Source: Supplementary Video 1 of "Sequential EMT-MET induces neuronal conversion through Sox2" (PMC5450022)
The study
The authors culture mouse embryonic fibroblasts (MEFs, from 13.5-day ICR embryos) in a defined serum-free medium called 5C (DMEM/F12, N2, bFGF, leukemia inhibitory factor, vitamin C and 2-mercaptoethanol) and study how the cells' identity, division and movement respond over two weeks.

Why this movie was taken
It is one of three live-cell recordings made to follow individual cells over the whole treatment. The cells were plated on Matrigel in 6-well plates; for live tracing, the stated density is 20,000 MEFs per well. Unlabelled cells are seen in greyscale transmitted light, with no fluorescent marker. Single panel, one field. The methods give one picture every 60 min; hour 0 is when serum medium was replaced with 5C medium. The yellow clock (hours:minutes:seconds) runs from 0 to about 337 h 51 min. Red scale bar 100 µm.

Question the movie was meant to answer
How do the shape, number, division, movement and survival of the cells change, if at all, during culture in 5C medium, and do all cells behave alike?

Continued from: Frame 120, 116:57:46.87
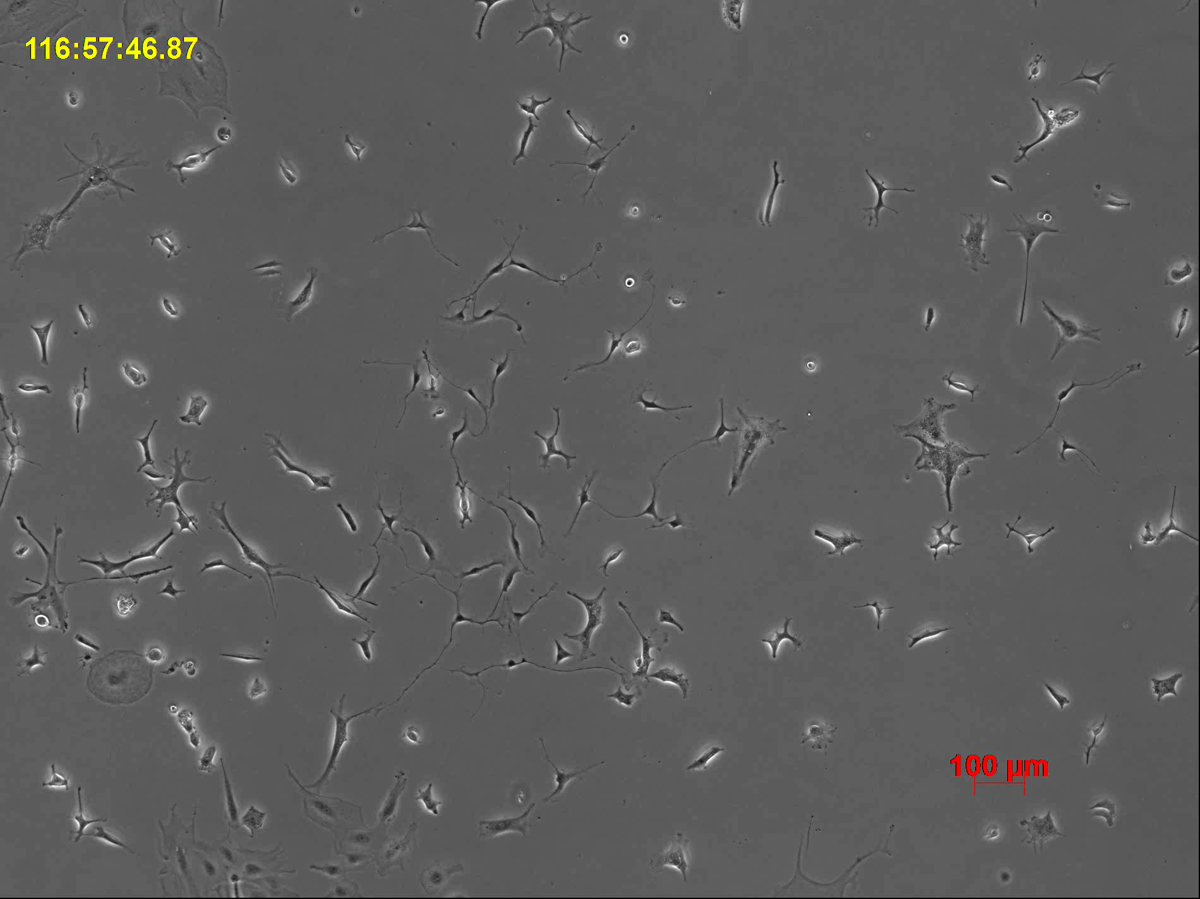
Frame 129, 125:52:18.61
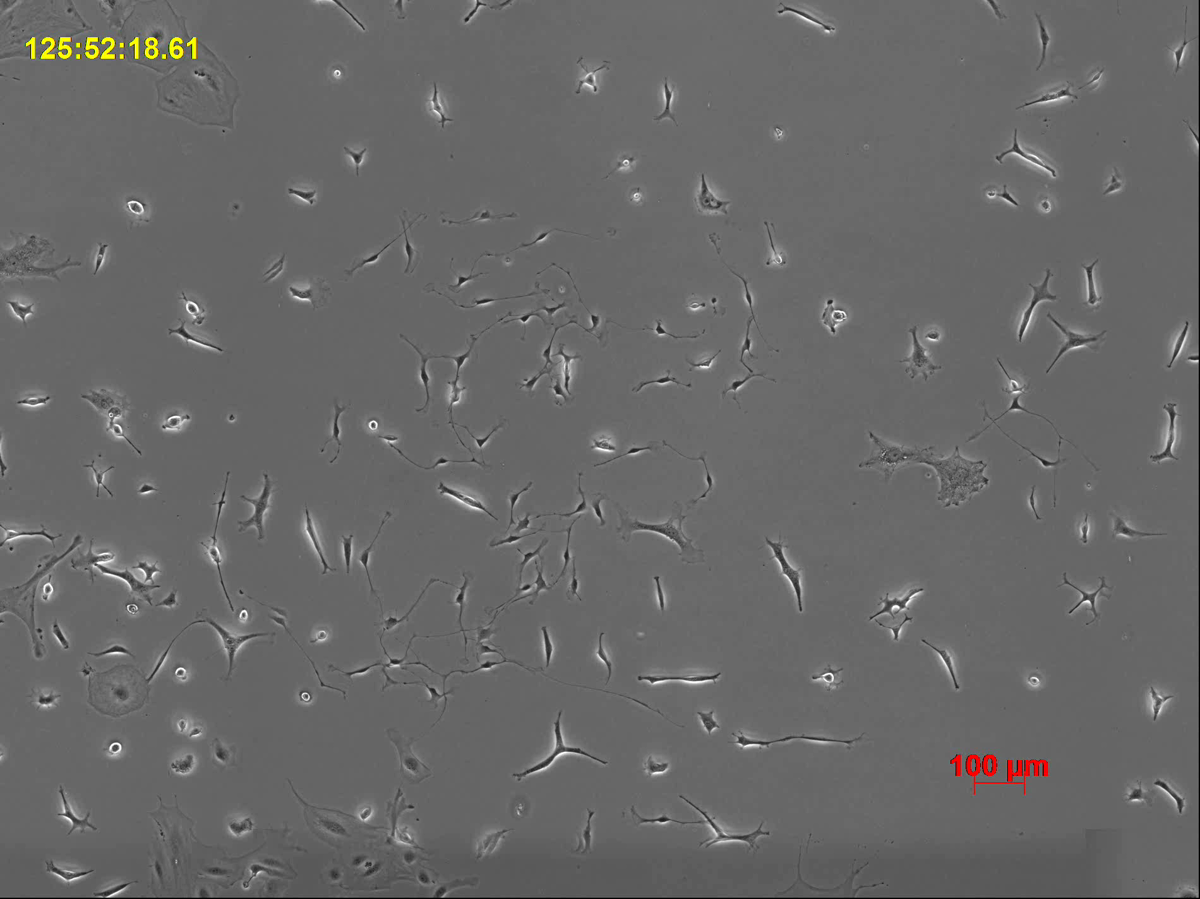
The fine-process cells keep increasing their share of the centre while the population as a whole changes little, perhaps 120 attached cells. Small bodies with hair-thin, often beaded arms now crowd into several irregular clusters, but the chains that linked some of them at 117 hours have been replaced by different ones. Such constant rewiring favours exploratory protrusions over stable junctions. Division probably adds members: at about 121 hours a bright pair of touching round cells appears at the network's left edge, and an hour later separate small cells lie around that spot. The parent is uncertain, and inward migration or shape change could contribute too.

The broad cells show that staying put is not inactivity. The low-left disc keeps its place but its smooth rim becomes polygonal, probably because edge retraction leaves corners held by firm adhesions. The large flat cell at right throws out a long arm around 122–123 hours, then draws it in and widens sideways, with little net travel. In contrast, the many-armed cell in the upper left appears to creep toward the edge of the field as it spreads, so large cells are not uniformly sedentary.

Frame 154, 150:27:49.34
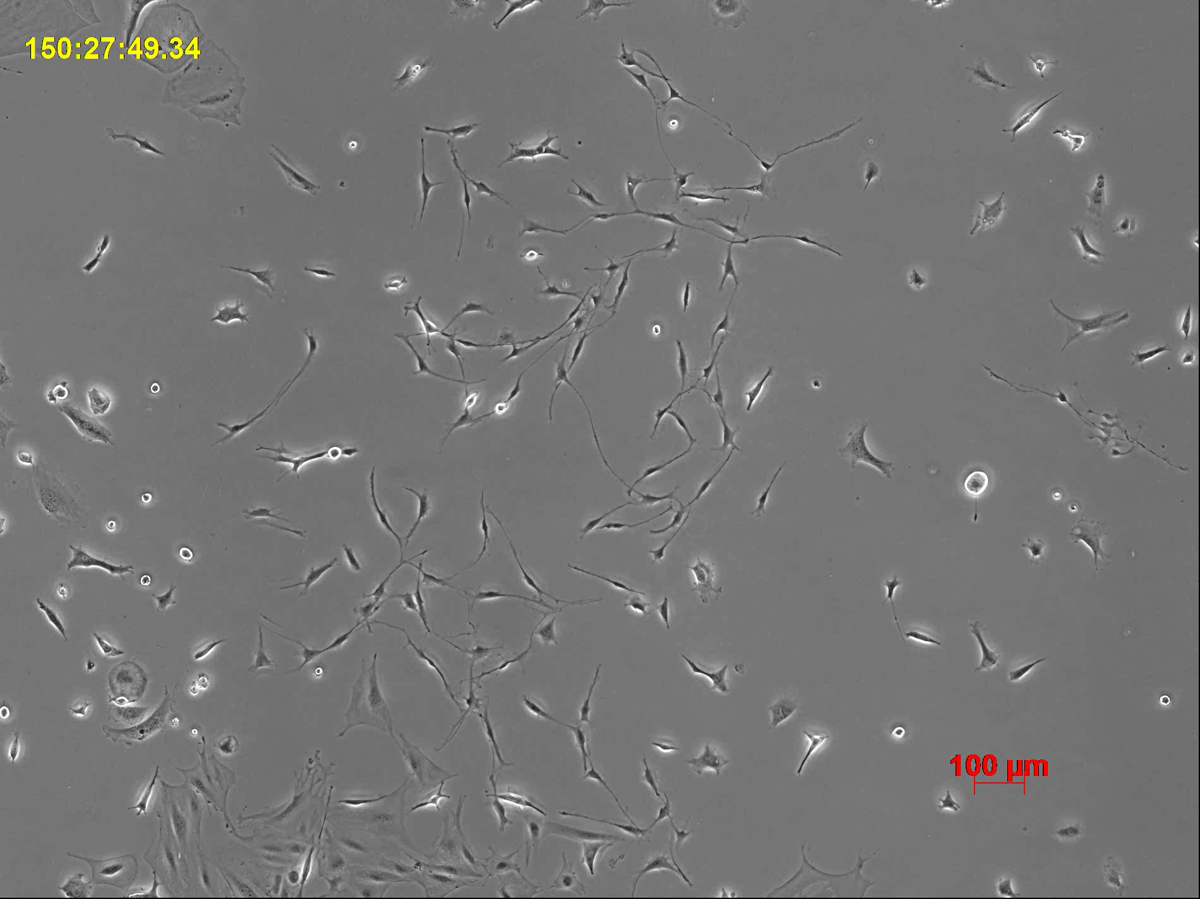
Growth has resumed, but only locally: attached cells rise from perhaps 120 to about 150–170, mostly in the fine-process network and a flat-cell colony at the lower left, while the right side stays sparse. Selective division of a minority responsive to bFGF is a plausible cause, but inward migration could contribute and I cannot trace a complete division in this stretch. The colony was partly hidden by a darker strip at 126 hours, so its gain is less certain.

The network cells spread upward and align into branching chains, with less beaded arms and fuller bodies by 150 hours. Migrating neural-crest cells form similar loose chains, with filopodial contacts that break and re-form (PMC3367809), but shape alone does not establish identity here.

The low-left disc holds its place but shrinks to roughly 80 µm. The large flat cell at right keeps remodelling until about 147 hours, and a big, bright, round cell then occupies its position, consistent with mitosis or detachment. With the colony's expansion, this would fit flat cells that still proliferate as well as spread.

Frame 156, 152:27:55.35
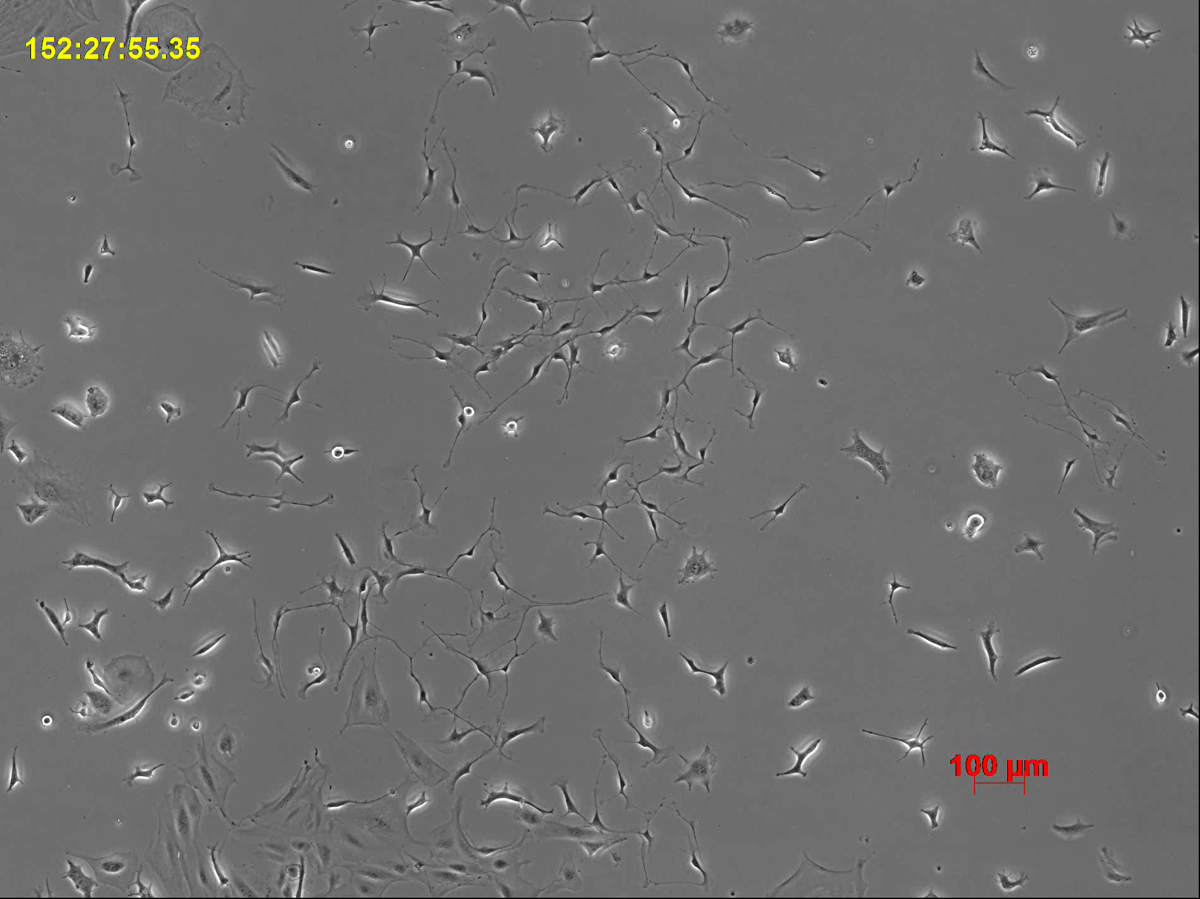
The large flat cell at right divides, completing the sequence begun two hours earlier. The big round cell that replaced it becomes two smaller, touching round cells within an hour. An hour later they are separate: one is flattening, while the other, roughly 100 µm away, is still mostly round. Mitotic rounding, cytokinesis and re-adhesion explain this sequence better than detachment. Cells this broad thus round, divide and begin to respread within two to three hours, so long-lasting rounding needs another explanation.

On the left, several small, bright round cells re-attach within one to two hours, becoming angular, Y-shaped or many-armed. They were therefore viable, and much of the apparent gain in attached cells here is respreading. Some could be recent daughters, but I see no parents. The low-left disc re-expands to roughly 100 µm, so its shrinkage was reversible.

The network has not settled: its thin, often beaded arms are redrawn almost hourly and its chains break and re-form, again favouring exploratory contacts.

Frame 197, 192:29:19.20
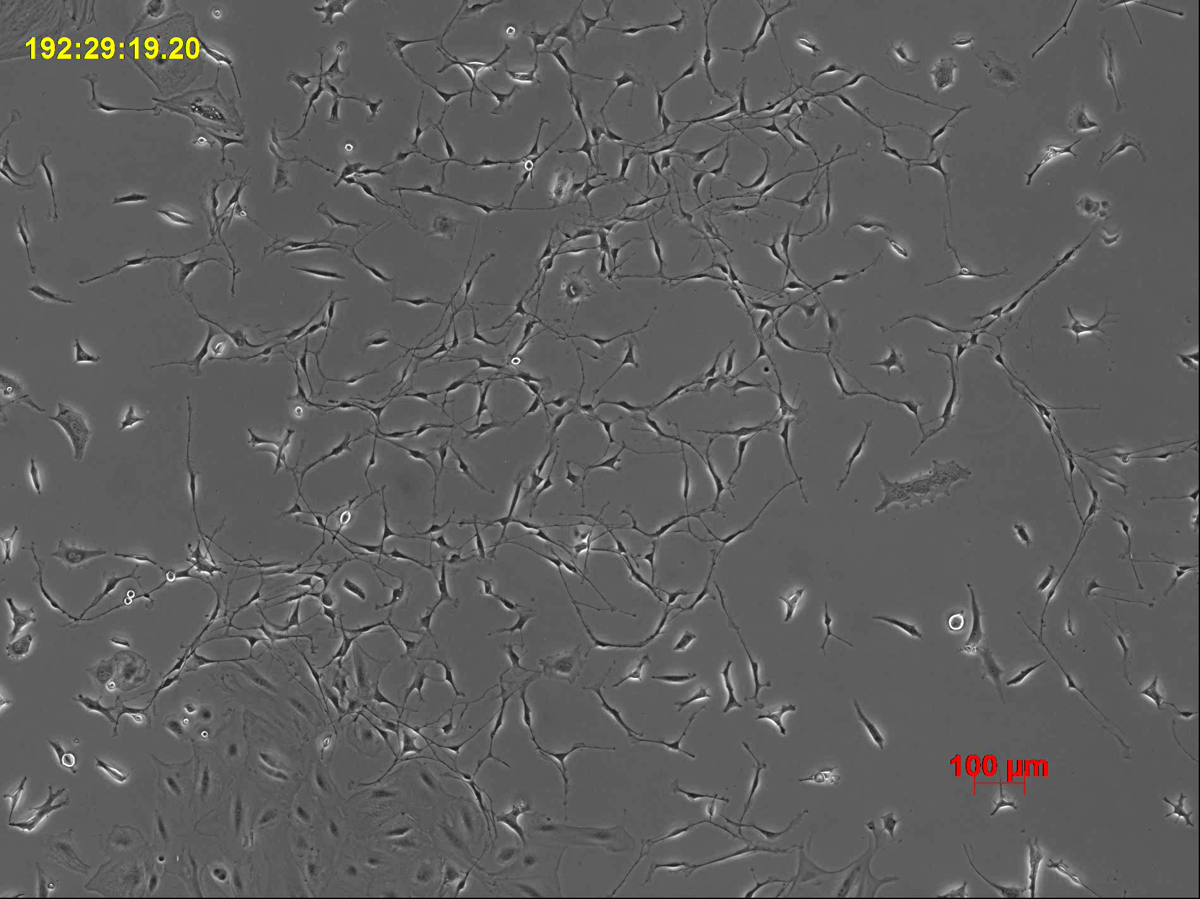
The small fine-process cells now expand rapidly while most others do not. Attached cells roughly double, from about 200 to about 400, with most of the gain after about 166 hours. The network thickens throughout its interior, and one division can be followed at its upper-left edge: at about 168 hours a slender cell is replaced by two touching round cells, and an hour later two slender cells extend arms there. Proliferation of a bFGF-responsive subset is therefore a better explanation than immigration alone. Spindle and star-shaped cells at the far left and lower right stay sparse, so the shared medium does not drive all cells alike.

The network cells line up end to end into branching cords around open spaces, and the small group at right also lengthens into chains. Contact guidance probably aligns them, although links still change between hours.

The flat-cell colony at lower left also grows, its nucleated sheet advancing perhaps 150–200 µm beneath or beside the network. Flat cells are not uniformly successful: the low-left disc keeps its place but contracts after about 179 hours and becomes refractile and bubbly, suggesting stress, though earlier recoveries argue against calling it death.

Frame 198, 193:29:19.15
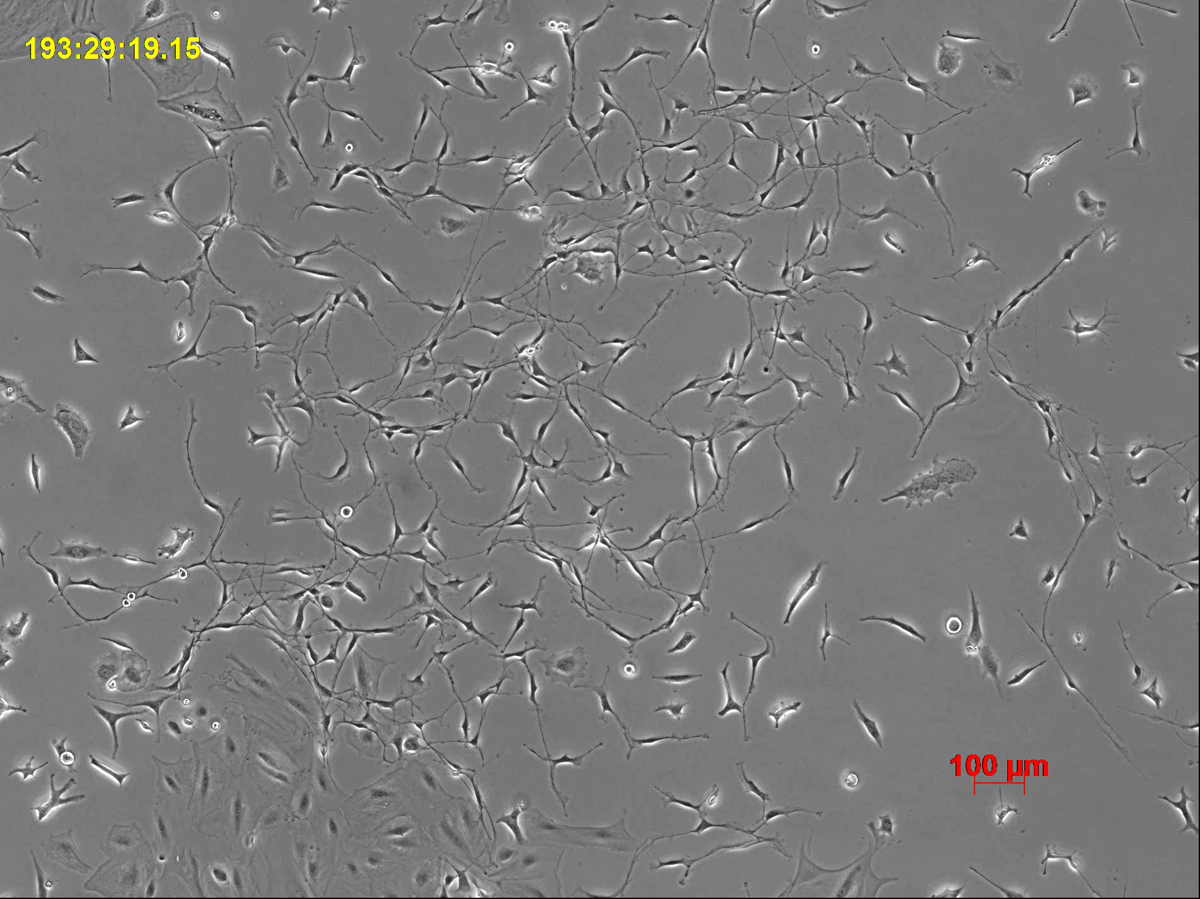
The network cells move mainly by shuffling along and between existing tracks, with no clear net gain in number over this hour. One elongated cell at the network's left edge shows how: its body appears to slide about 50 µm toward the chains while the tip of its trailing arm stays almost in place. The leading arm probably holds new adhesions while actomyosin pulls the nucleus and soma forward before the rear lets go, which supports my earlier guess of delayed rear retraction.

Central links and loops are redrawn, but the diagonal strand near the centre and the long chains at right keep much of their course. Links are therefore changeable, yet some routes outlast individual contacts, probably through contact guidance.

Several isolated star and spindle cells at the far left and right barely move, so my earlier contrast between mobile small cells and stationary flat ones was too simple. The flat colony also holds its boundary. A few cells have newly rounded, but neither division nor death can be established.

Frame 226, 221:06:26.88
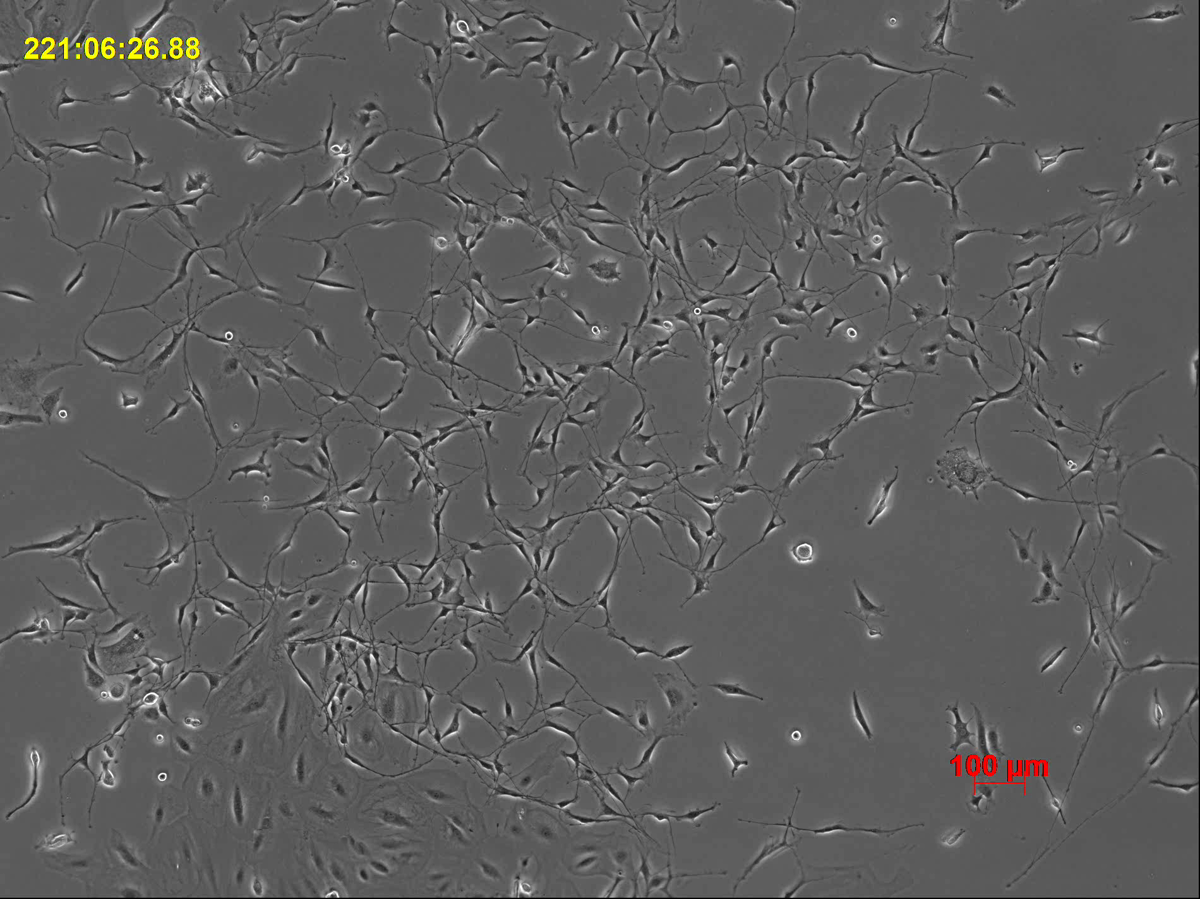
The fine-process population keeps expanding outward as well as thickening. Attached cells rise from roughly 400 to about 500, filling the formerly sparse upper left and linking the centre with the right-hand chains. Division within the network is now visible: at about 215 and 216 hours pairs of small, bright, touching round cells sit on the cords, and an hour later two small angular cells lie in each place. Outward crawling along neighbours probably spreads the progeny. By contrast, the lower right grows emptier as many isolated spindle and star cells disappear; they may have crawled away, joined the network or died.

The cords remain motile rather than becoming a fixed tissue. Loops open, shift and close within each few hours, while the overall branching pattern survives, so attraction and alignment probably matter more than stable junctions.

The flat colony barely gains ground, its upper edge creeping forward perhaps 100 µm while fine-process cells pack along its border. A broad nucleated cell again occupies the low-left disc's place, so that cell's stress was probably reversible. The large ragged cell at right repeatedly contracts and respreads nearly in place, ending granular.

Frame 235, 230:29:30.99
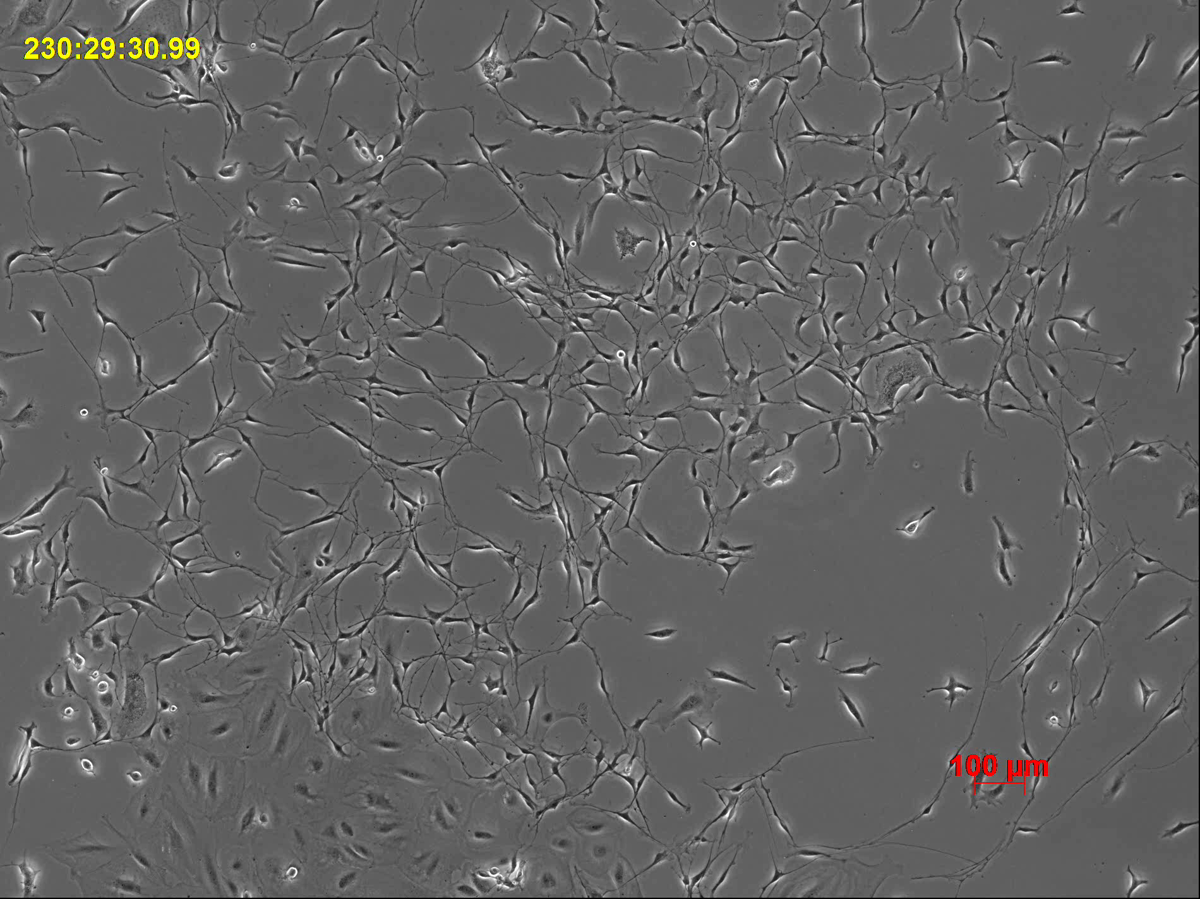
The fine-process cells reorganize while still multiplying: attached cells rise by about a tenth in nine hours, from roughly 500 to about 550–600, with most of the gain in the upper right. Undetected division and crawling along neighbours could both contribute. Short chains at right join into a long cord skirting the empty area, while central loops break and re-form, so contact guidance probably gathers motile cells along shared routes. Few bridge that gap, where scattered spindle and star cells persist. An 83-minute clock gap near 222 hours brings only modest rounding, mostly low on the left, unlike the widespread response at 102 hours.

The large granular cell at right needs a correction: it does not simply respread in place, but creeps about 200 µm to the network's edge and flattens among slender neighbours. A granular broad cell left of the colony swings its long axis nearly upright, while refractile cells persist beside it, some perhaps dying. The colony border barely advances.

In the open area, a bright, rounded cell stays refractile for about nine hours, becoming lobed without resolvable daughters; weak adhesion or stress fits better than ordinary mitosis.

